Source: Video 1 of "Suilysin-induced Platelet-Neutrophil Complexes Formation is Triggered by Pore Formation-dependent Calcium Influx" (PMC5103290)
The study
The authors treat human blood or platelets with suilysin (SLY), a secreted cholesterol-dependent cytolysin of the bacterium Streptococcus suis, and test whether and how it activates platelets and makes them bind to neutrophils.

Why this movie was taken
It is the toxin-treated sample in a set of four calcium recordings; the others use toxin pretreated with cholesterol, a non-hemolytic mutant toxin (P353V), and PBS only. Platelets from healthy donors were washed, loaded with the calcium probe Fluo-8 (green, brighter when calcium inside the cell is higher), resuspended in HBSS with 2 mM calcium and given recombinant SLY (1 µg/mL). Single panel, confocal time series (Olympus FV1000, XYT scanning) in a Petri dish. The frame interval, scale and exact moment of toxin addition relative to the first frame are not stated. The file was identified from its caption and file order; the frames carry no label.

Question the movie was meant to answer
Does the calcium signal in platelets change after the toxin is added, and if so, when and in which cells?

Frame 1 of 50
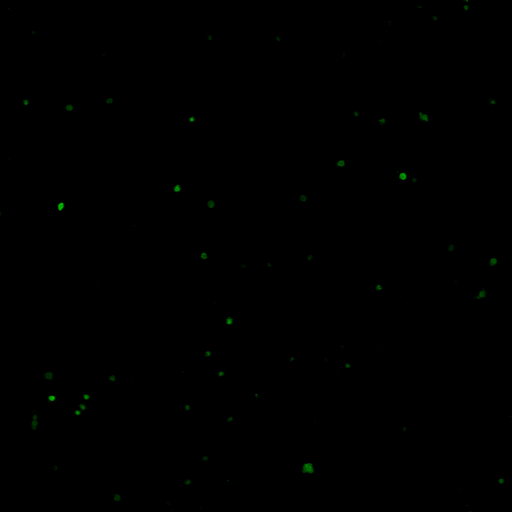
These are washed human platelets, anucleate fragments shed by megakaryocytes, resting in a dish without plasma or other blood cells. A resting platelet is known to hold cytosolic calcium near 100 nM, with pumps in the plasma membrane and the dense tubular system working against the roughly 2 mM calcium outside. Agonists normally raise calcium through IP3-driven store release followed by store-operated entry, which drives shape change, granule secretion and integrin activation. Suilysin could bypass those receptors: cytolysins of this family bind membrane cholesterol and assemble into large pores, through which calcium would run down its gradient. The experiment asks whether that happens, and in which platelets.

At this point most platelets report low calcium, with dim to moderate Fluo-8 signal, and lie singly and well apart, so there is no widespread aggregation. A handful are much brighter, and a few sit in small groups or a clump. The bright ones may have been partly activated by washing or contact with the dish, or already reached by toxin, since the time of addition is unknown. Fluo-8 is a single-wavelength dye, so uneven loading or platelet thickness could also explain the spread; each platelet's change from its own baseline will be more informative.

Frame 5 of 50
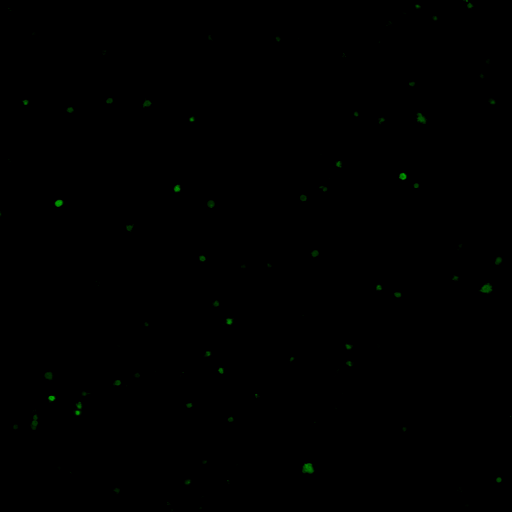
The platelet population is still holding calcium at or below its starting level: dim platelets that stay in place keep the same Fluo-8 signal within a few per cent, and no rise spreads across the field. The brightest fixed ones fade instead, most by about a tenth and one by nearly a third. The companion recordings without active toxin show the same slow fading of bright cells, so bleaching or recovery from handling explains it better than suilysin. Either toxin has not yet arrived or too few pores have formed; cytolysins of this family must oligomerise before they open a pore, and in red cells that step sets a lag [PMC4823331].

One bright, mobile platelet behaves differently, falling to a dim signal for two frames and then brightening again. It could be firing separate calcium transients, with store release followed by pump-driven recovery, which argues against a lasting large leak; but it shifts and turns, so passing out of the optical section could do the same. Several loosely held platelets appear, fade or drift, and the group near one edge looks larger, probably through settling and tumbling rather than new activation or aggregation.

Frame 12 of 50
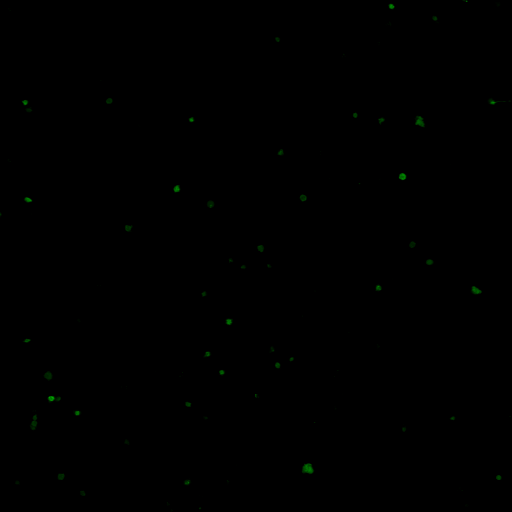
The anchored platelets still show no calcium flood: dim ones hold nearly the same Fluo-8 signal, while bright ones keep fading slowly, to roughly four-fifths of their starting level, so no net leak outruns the pumps. What changes is adhesion under flow. Until the last step, loosely held platelets mostly jitter or drift slowly; then many are displaced together in roughly the same direction, while firmly attached neighbours do not move. A fluid disturbance explains this better than activation, which would not push separate cells the same way. It could be the toxin being pipetted in, but none of the three companion recordings contains a comparable sweep, so it is not a dependable marker of addition.

The bright mobile platelet is carried along, still bright but changing outline, and the group near the edge shifts and looks smaller, both favouring tumbling over calcium transients or aggregate growth. One platelet at the opposite side now shows a thin streak, perhaps a pulled membrane tether or a cell smeared by movement during the scan.

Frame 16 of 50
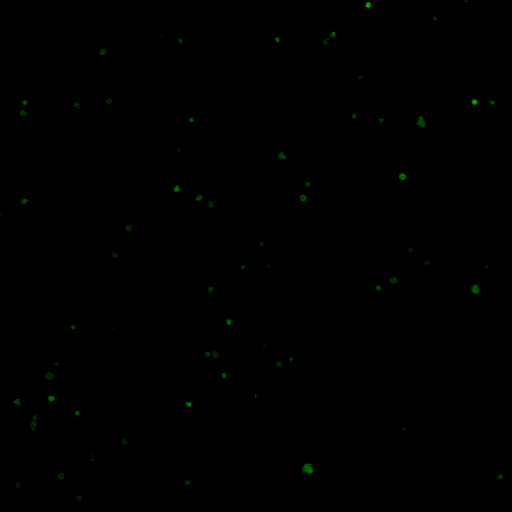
A few anchored platelets now raise their calcium, the first convincing change from individual baselines. One previously dim platelet near the top and another in the lower part of the field step up about twofold in Fluo-8 signal together and stay brighter through the next frame, while a ring-shaped platelet near the centre rises more gradually. None of them moves noticeably, and most fixed neighbours do not rise, so a general focus or illumination change is unlikely. These cells may have reached a threshold number of suilysin pores first, but anchored platelets in the PBS and mutant-toxin recordings also make occasional rises of this size, so ordinary activation by the dish surface, with receptor-driven store release, is just as plausible this early.

Many other newcomers are platelets settling into the optical section: several fade in over successive frames, and one arrives already bright and stays, so its rise was not witnessed. The thin streak vanished within one frame, which favours motion smear or a very brief tether. The large clump does not grow, so there is still no sign of aggregation.

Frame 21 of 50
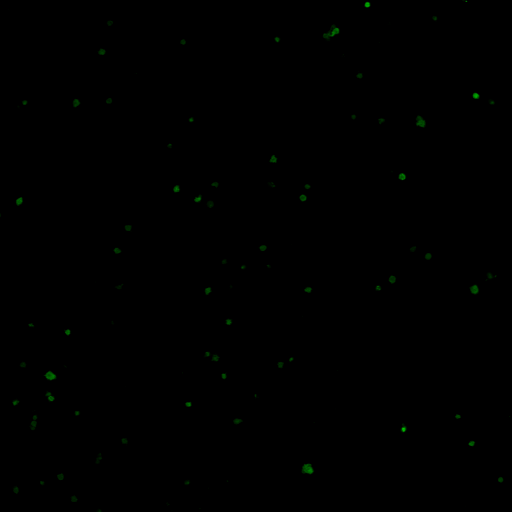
More platelets now raise calcium one at a time, with neighbours staying near baseline. The clearest is a large, dim, anchored platelet near the lower left: its Fluo-8 signal steps up partway through the interval, climbs again in the next frame and stays high. Its outline also becomes more angular, possibly shape change, though tilting could contribute. A second fixed platelet, toward the lower right, stays dim until the last frame and then jumps; whether that rise lasts is not yet known.

Such staggered, abrupt onsets fit each platelet crossing its own threshold of pore-driven calcium entry, but store release followed by store-operated entry could also be this fast and sustained. Many fixed platelets, including the ring-shaped one near the centre, hold steady, so a field-wide focus change is unlikely.

Other platelets brighten while shifting or turning, so their calcium is uncertain. The small upper group looks larger, perhaps from a platelet joining or reorientation, but the big lower clump has not grown.

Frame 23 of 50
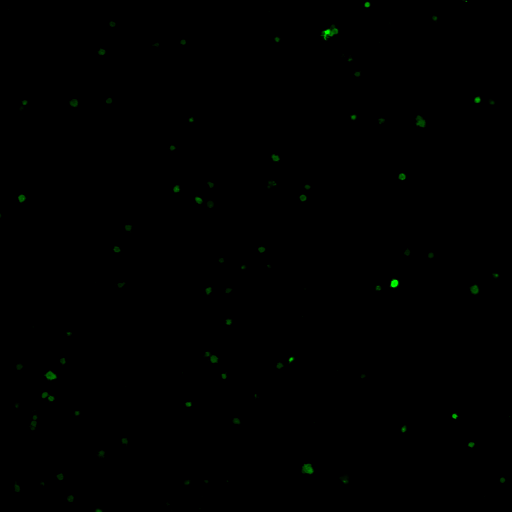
Calcium entry is now stronger and reaches more platelets at once, still cell by cell. In the latest frame a previously dim platelet right of centre jumps to by far the highest Fluo-8 signal of any single cell. It shifts only slightly, and its close neighbour stays dim. Two fixed platelets, one below centre and one in the upper right, also brighten in that frame, as does one member of the small upper group, whose ragged outline could be early shape change or motion during the scan. So large and abrupt a rise fits pores overwhelming the pumps, though receptor-driven release with store-operated entry is not excluded.

Not every rise lasts. The lower-right platelet that jumped earlier stays bright for one more frame, then partly dims, while the large lower-left platelet remains high. Pumping or membrane repair could lower calcium; dye escaping through large pores would look the same. A platelet near the right edge flashes for one frame, but it moves, so tumbling could explain that. The big lower clump still has not grown.

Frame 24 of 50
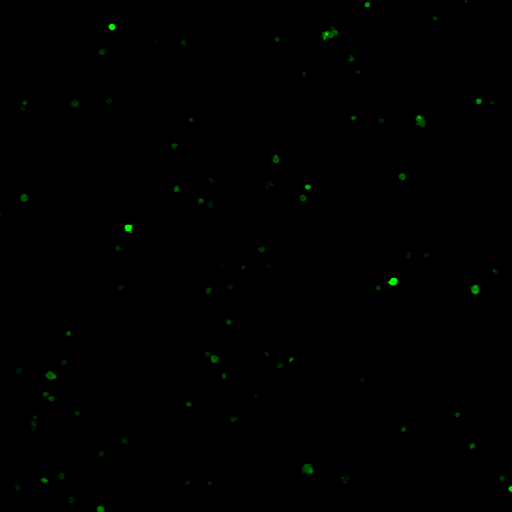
Calcium is now flooding individual platelets more often, still cell by cell and to different levels. A dim platelet left of centre jumps in one frame to an intense Fluo-8 signal without leaving its place, and another near the upper left does the same with only a small shift. A third, above centre, rises more modestly while the ring-shaped platelet close to it stays unchanged. The group near the right edge and one member of a small upper-right group roughly double their signal in the same frame, as the rest of the latter stays level. That contrast argues against a shared diffusible agonist such as ADP as the main trigger, and fits each platelet's own pore load, though differing sensitivity could also explain it.

The platelet that jumped right of centre remains very bright and now has a pointed side, while the new one left of centre bears a small knob. These could be early shape change or membrane blebbing, known consequences of high calcium, or just turning.

The platelet below centre dims after one frame, so its rise was brief or a reorientation. The big lower clump still has not grown.

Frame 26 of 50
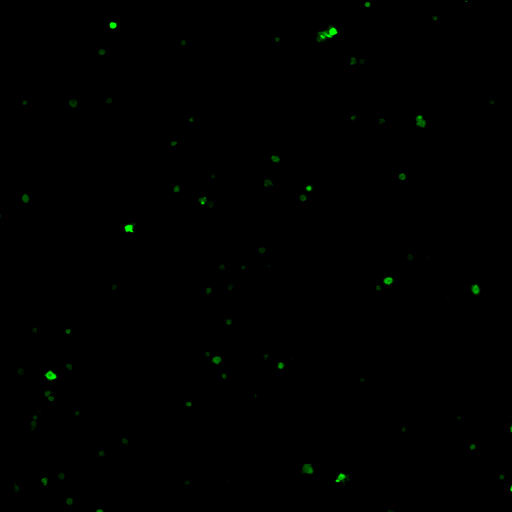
Calcium is still flooding platelets one at a time, and some that had already responded now diverge. One member of the small upper group jumps to an intense Fluo-8 signal and holds it for a second frame. The large lower-left platelet, on a plateau until now, takes another step up, as if more pores opened or its pumps began to fail. A dim cell below centre brightens in place, and a ragged little group beside the big lower clump lights up. The clump itself stays unchanged, again arguing for a cell-by-cell trigger.

The platelet right of centre fades over two frames, loses its point and shows a dimmer interior, while the one left of centre stays intense. Calcium recovery, dye loss through pores or turning could each explain the fading. The modest rise beside the unchanged ring-shaped platelet persists.

The fixed upper-right platelet that rose three frames ago stays in place and sinks back toward its baseline, so its calcium rise was real but short. A bright, loosely held cell farther toward the edge is a different one; it shifts and then leaves the optical section.

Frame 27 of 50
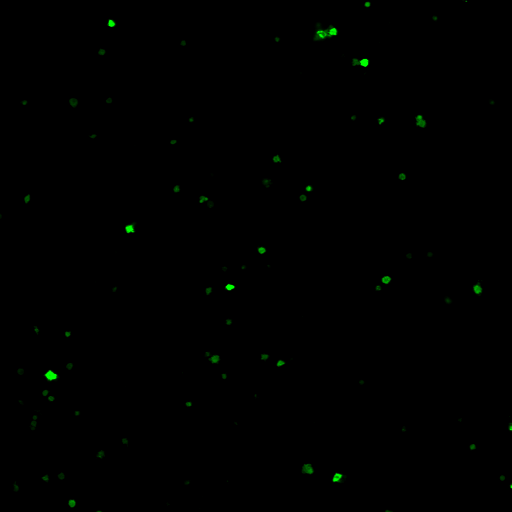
Calcium breaks through in several more platelets within a single frame, making this one of the busiest intervals so far. Two dim cells, one below and left of centre and the other beneath the small upper group, jump to intense Fluo-8 signal. A third near the centre rises more moderately in place, and a small fixed cell in the upper right more than triples. The cell beneath the upper group shifts slightly and now almost touches a partner that stays dim, so contact with a flooded platelet does not immediately trigger its neighbour. These onsets, spread among many unchanged cells, still fit individual pore thresholds, although differing agonist sensitivity remains possible.

The large lower-left platelet brightens further, consistent with calcium entry outpacing its pumps. The platelet left of centre stays intense and looks more angular, possibly through shape change. In the upper group, the flooded member dims slightly as an adjoining cell brightens; tumbling could explain both. The ragged group beside the lower clump is now compact and ring-like, probably after turning, and the clump itself remains unchanged.

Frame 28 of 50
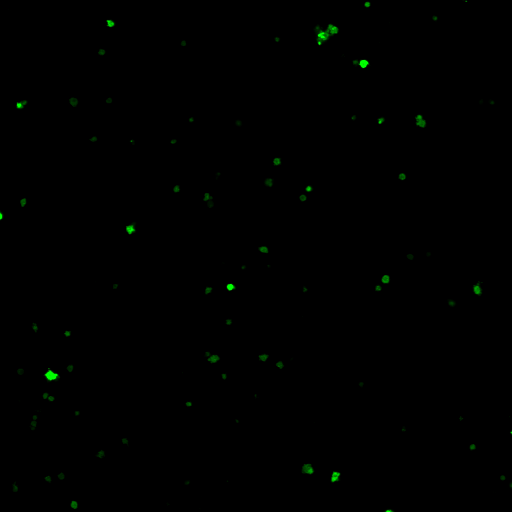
Calcium signals are now turning over: several recently flooded platelets lose Fluo-8 signal while few new cells light up. The platelet left of centre drops from an intense, even signal to a weaker, mottled one without leaving its place, and its outline becomes lobed. The bright upper-left cell dims slightly, as does the upper group's flooded member again, and the moderate riser near the centre falls back after one frame. Calcium extrusion or membrane repair could do this, but so could dye leaking through large pores, and turning may contribute.

The two cells that flooded most recently and most strongly stay intense and look rounder, possibly swelling as ions and water enter, or simply rotating. The large lower-left platelet also stays bright. The platelet touching the upper of the two remains dim, further evidence against spread by contact.

At the left edge a dim platelet brightens sharply, though it is cut off by the frame. Above it a bright cell appears beside a dim one; it probably drifted in, so its onset was not seen.

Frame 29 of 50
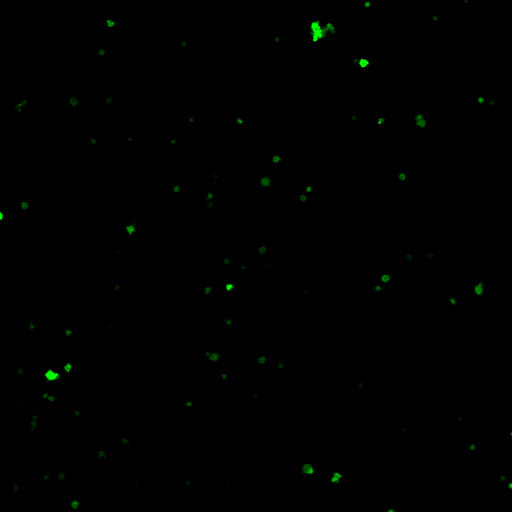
Calcium entry continues to recruit single platelets while earlier responders decline. The clearest new riser is a dim platelet beside the large flooded lower-left cell, whose Fluo-8 signal climbs about fourfold almost in place. That could reflect a factor released by its bright neighbour, but other nearby platelets stay dim, as does the cell touching the flooded one beneath the upper group. Individual pore load therefore still fits better. One flank of the big lower clump has also brightened gradually over the last two frames while the rest stays level, so packed platelets too respond separately. Two other bright cells, in the upper middle and near the upper right, have only just come into the optical section, so their calcium course is uncertain.

The platelet left of centre keeps fading and now shows clearer blunt projections, making shape change or blebbing likelier than rotation alone. The flooded cell below it dims slightly and extends a faint knob, while the large lower-left platelet stays intense. Recovery and dye loss remain indistinguishable.

Part of the upper group becomes intense again, through another calcium rise or by turning into the section. The bright cell that drifted in near the left edge dims within one frame while changing position, so its calcium course is uncertain.

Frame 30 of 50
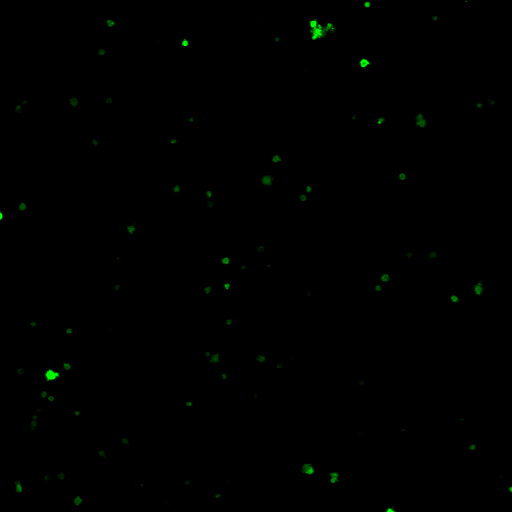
Calcium breaks through in two more separate platelets while most of the last interval's bright cells lose signal. A dim cell in the upper left jumps to intense Fluo-8 signal almost in place, and another just left of centre, newly settled, rises more moderately, with a brighter rim than interior. Nearby cells stay dim, again fitting individual pore thresholds.

The platelet beside the large flooded one falls to about half its peak after one frame, so its rise was brief. The upper-right cell dims as it shifts and the upper-middle one vanishes; both had only just entered the optical section and probably moved out again.

The flooded platelet below and left of centre fades sharply and looks smaller, without its knob, which weakens the swelling idea. Recovery, dye loss and turning remain possible. By contrast, the large lower-left platelet stays intense and keeps its projections. The cell beneath the upper group also stays bright, though its centre is dimmer and its dim partner is no longer distinct. One flank of the big lower clump stays raised and climbs slightly, while the clump as a whole does not grow.

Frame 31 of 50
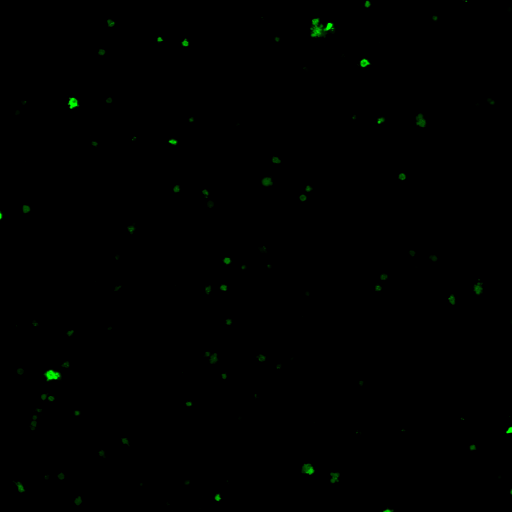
Calcium breaks through in another large, dim platelet, this time in the upper left, which goes from near-baseline to intense Fluo-8 signal within one frame and without leaving its place. Its smooth outline becomes ragged with small projections at the same step, so shape change or blebbing probably accompanies the calcium load. Its nearest neighbour stays dim, again fitting individual pore thresholds. A small cell near the lower edge also brightens almost in place. A third, in the upper middle-left, brightens but becomes spindle-shaped, so turning edge-on may contribute. Bright cells newly seen at the top and right edge probably drifted in, with their onsets unseen.

Earlier responders keep declining: the cell that jumped last frame dims, and the one left of centre fades further as its projections become less distinct. The large lower-left platelet remains bright but shows a patchier interior, perhaps the start of dye loss or calcium recovery. In the upper group, brightness shifts from one member to another, which tumbling could explain. The big lower clump keeps its one raised flank and does not grow.

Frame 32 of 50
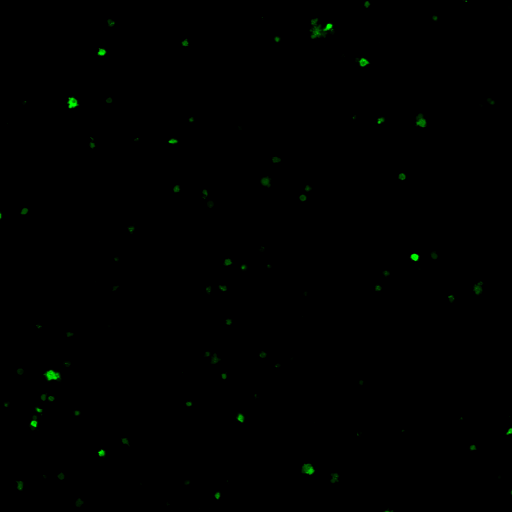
Calcium breaks through in at least four scattered platelets in one step. A faint cell toward the right jumps to the most intense, even Fluo-8 signal in its area, moving only slightly, while its close neighbour stays dim. Two others, in the upper left and lower left, brighten almost in place. In the small chain below the large flooded platelet, one member becomes intense and another rises modestly. That pairing could reflect a local released signal, but cells between them and the flooded platelet stay dim, so individual pore thresholds still fit better. A bright cell below centre was barely detectable before, so it may have settled into the section.

The ragged upper-left platelet stays intense, so its calcium load outlasts one frame. The large lower-left platelet, flooded for six frames, is still bright but has begun to lose signal. The small riser near the lower edge dims, and a small bright cell near the top disappears, through recovery, dye loss, detachment or lysis. One flank of the large lower clump stays raised without any growth.

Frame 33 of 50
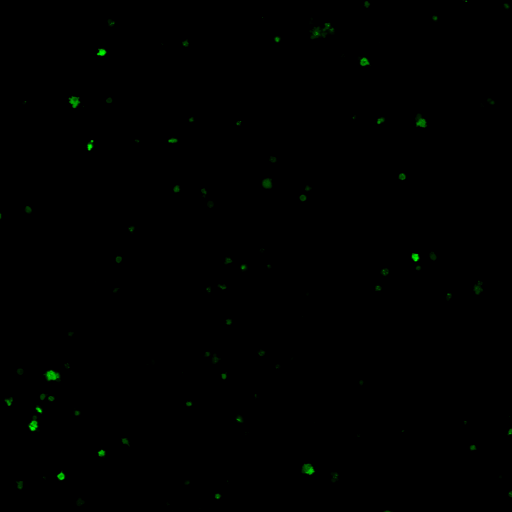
Calcium breaks through in two more isolated platelets, while several recent responders already lose signal. A dim cell near the lower left jumps to intense Fluo-8 signal in place. Another, in the upper left, does the same together with the small body beside it. A thin process already stood out there one frame earlier, so the body is more likely a bleb or projection sharing its cytoplasm than a second platelet responding at the same moment. Neighbours of both stay dim, as individual pore thresholds predict.

The ragged upper-left platelet dims but spreads into more distinct lobes around a darker rounded area, so its shape change outlasts peak calcium signal. The cell that flooded toward the right stays bright but turns from smooth to ragged one frame later, suggesting that distortion follows calcium entry, perhaps through cytoskeletal breakdown or blebbing; turning could contribute.

The upper group's bright member and the cell below centre fade, through recovery, dye loss or tumbling. The large lower-left platelet is also declining, now about a third below its peak, while one flank of the big lower clump stays raised.

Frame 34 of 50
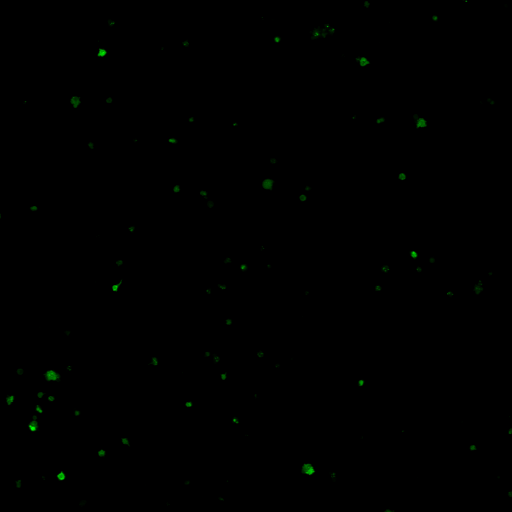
Calcium breaks through in two more isolated platelets while several earlier floods collapse. A faint cell left of centre becomes intense in Fluo-8 and shows a long, thin tail, probably a filopodium or pulled membrane tether filled with the same calcium-loaded cytoplasm, though motion during the scan could smear it. A dim cell in the lower right also jumps, in place and without close neighbours, again fitting an individual pore threshold.

The upper-left platelet that flooded with its small body falls to a dim signal after one frame, and the body disappears. Their shared timing favours a bleb or projection over a second platelet. So fast a loss could mean dye escaping through pores, but pumping or turning remains possible. The ragged upper-left cell fades further and looks more compact.

The flooded cell toward the right is smooth again, so its raggedness was probably turning, weakening my earlier idea that distortion followed calcium entry. The large lower-left platelet joins the decline: it has lost more than half its peak signal within three frames and looks patchier. The big lower clump keeps its raised flank and does not grow.

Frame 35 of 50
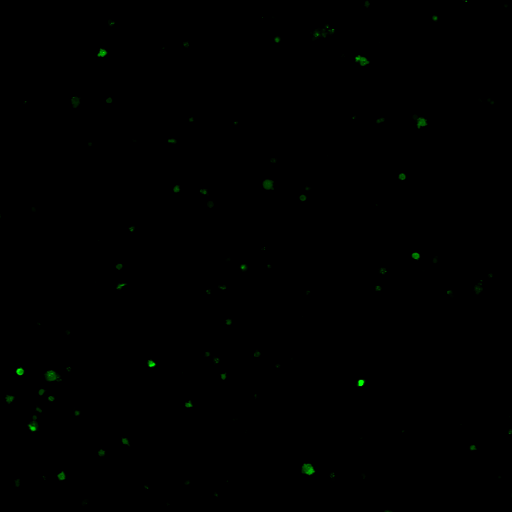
Calcium breaks through in two more platelets while the longest-lasting flood keeps failing. A faint cell to the outer side of the large lower-left platelet jumps to intense Fluo-8 signal in place, with a bright rim around a darker centre, and a cell farther toward the middle brightens as it shifts slightly. Cells near both stay dim, again fitting individual pore loads. The lower-right platelet that flooded last frame climbs further, so its calcium entry still outpaces its pumps.

The large lower-left platelet drops to under a third of its peak and turns patchier, and its side projection breaks into faint spots. Dye escaping through pores, calcium recovery or shedding of microvesicles could explain this; strongly raised calcium is known to drive such shedding.

The tailed cell dims to a tilted spindle without a distinct tail, making a stable filopodium less likely than turning or a transient tether. Several other cells fade or vanish, possibly by leaving the section. The raised flank of the big lower clump begins to dim, with no aggregate growth.

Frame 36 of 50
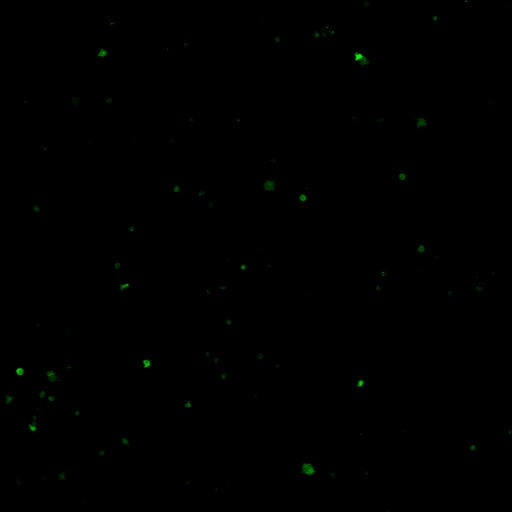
Losses now outnumber new calcium floods. The ring-shaped platelet near the centre is the clearest fixed riser: its Fluo-8 signal increases in place, strongest around its rim, while the large round platelet and small faint cell beside it do not brighten, again fitting an individual pore load. Beneath the upper group, a platelet attached to the one that flooded nine frames ago now becomes intense itself as that earlier responder keeps fading. It is probably the partner that had stayed dim, so contact with a flooded cell neither triggered it at once nor spared it, and the two evidently do not share calcium. A faint cell near the left edge also brightens, but it shifts, so settling is possible.

The lower-right platelet drops from its peak in place, and the large lower-left one fades further and stays patchy. Dye loss through pores or calcium extrusion would both fit. The flooded cell outside the latter stays bright. The bright cell toward the right dims while moving, so its fall is uncertain. The formerly tailed platelet thickens as it shifts, favouring turning. The raised flank of the big lower clump fades back toward the rest.

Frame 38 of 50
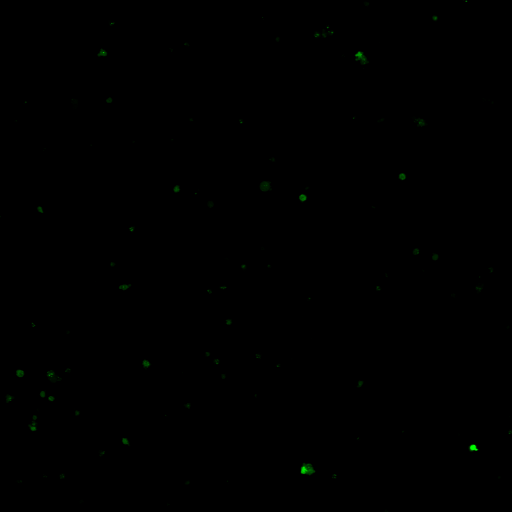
Calcium breaks through in an isolated lower-right platelet and in a second part of the big lower clump. The single cell jumps in place from dim to intense Fluo-8 signal, keeps it for a second frame and carries a small side knob, possibly a bleb. In the clump, the flank opposite the one that responded earlier jumps nearly threefold at the same step and also stays high, while the first flank keeps fading. Even platelets packed together therefore respond individually and at different times, and the clump's outline does not grow, so calcium entry has not yet led to visible aggregation.

Elsewhere decline dominates. The lower-right platelet that flooded earlier keeps falling to a dim remnant, and the flooded cells at and nearer the left edge also dim almost in place. Dye escape through pores, calcium extrusion or membrane repair could do this. The ring-shaped platelet near the centre largely keeps its raised signal, so bleaching or focus drift alone is unlikely. The platelet that flooded last beneath the upper group fades and becomes ragged, perhaps by turning.

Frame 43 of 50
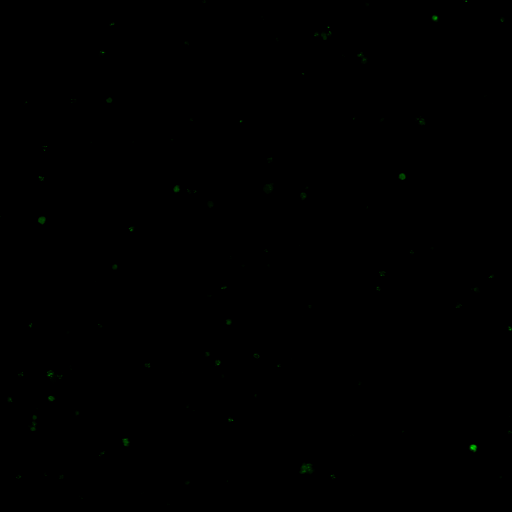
Platelets are now completing the cycle from calcium flood to loss, and few new floods begin. One cell in the lower left brightens in place, peaks a frame later, then fades over two frames to a lobed, mottled remnant. A member of the loose group near the top jumps to intense Fluo-8 signal, holds it for about three frames, then fades; its partners, already reduced to faint spots, do not respond.

The ring-shaped platelet near the centre loses its raised signal, and the lower clump's bright flank falls to match the rest, with no aggregate growth. Fixed platelets that never flooded fade too, but only by about 2 per cent per frame, so bleaching cannot account for such fast losses. Several spent cells keep only faint spots instead of an even dim signal. Calcium recovery alone should leave the cytosol evenly dim, so dye escape through pores now seems likelier, with spots perhaps marking dye trapped in organelles.

The isolated lower-right platelet stays bright, slightly past its peak, and loses its knob; one near the upper right slowly brightens.

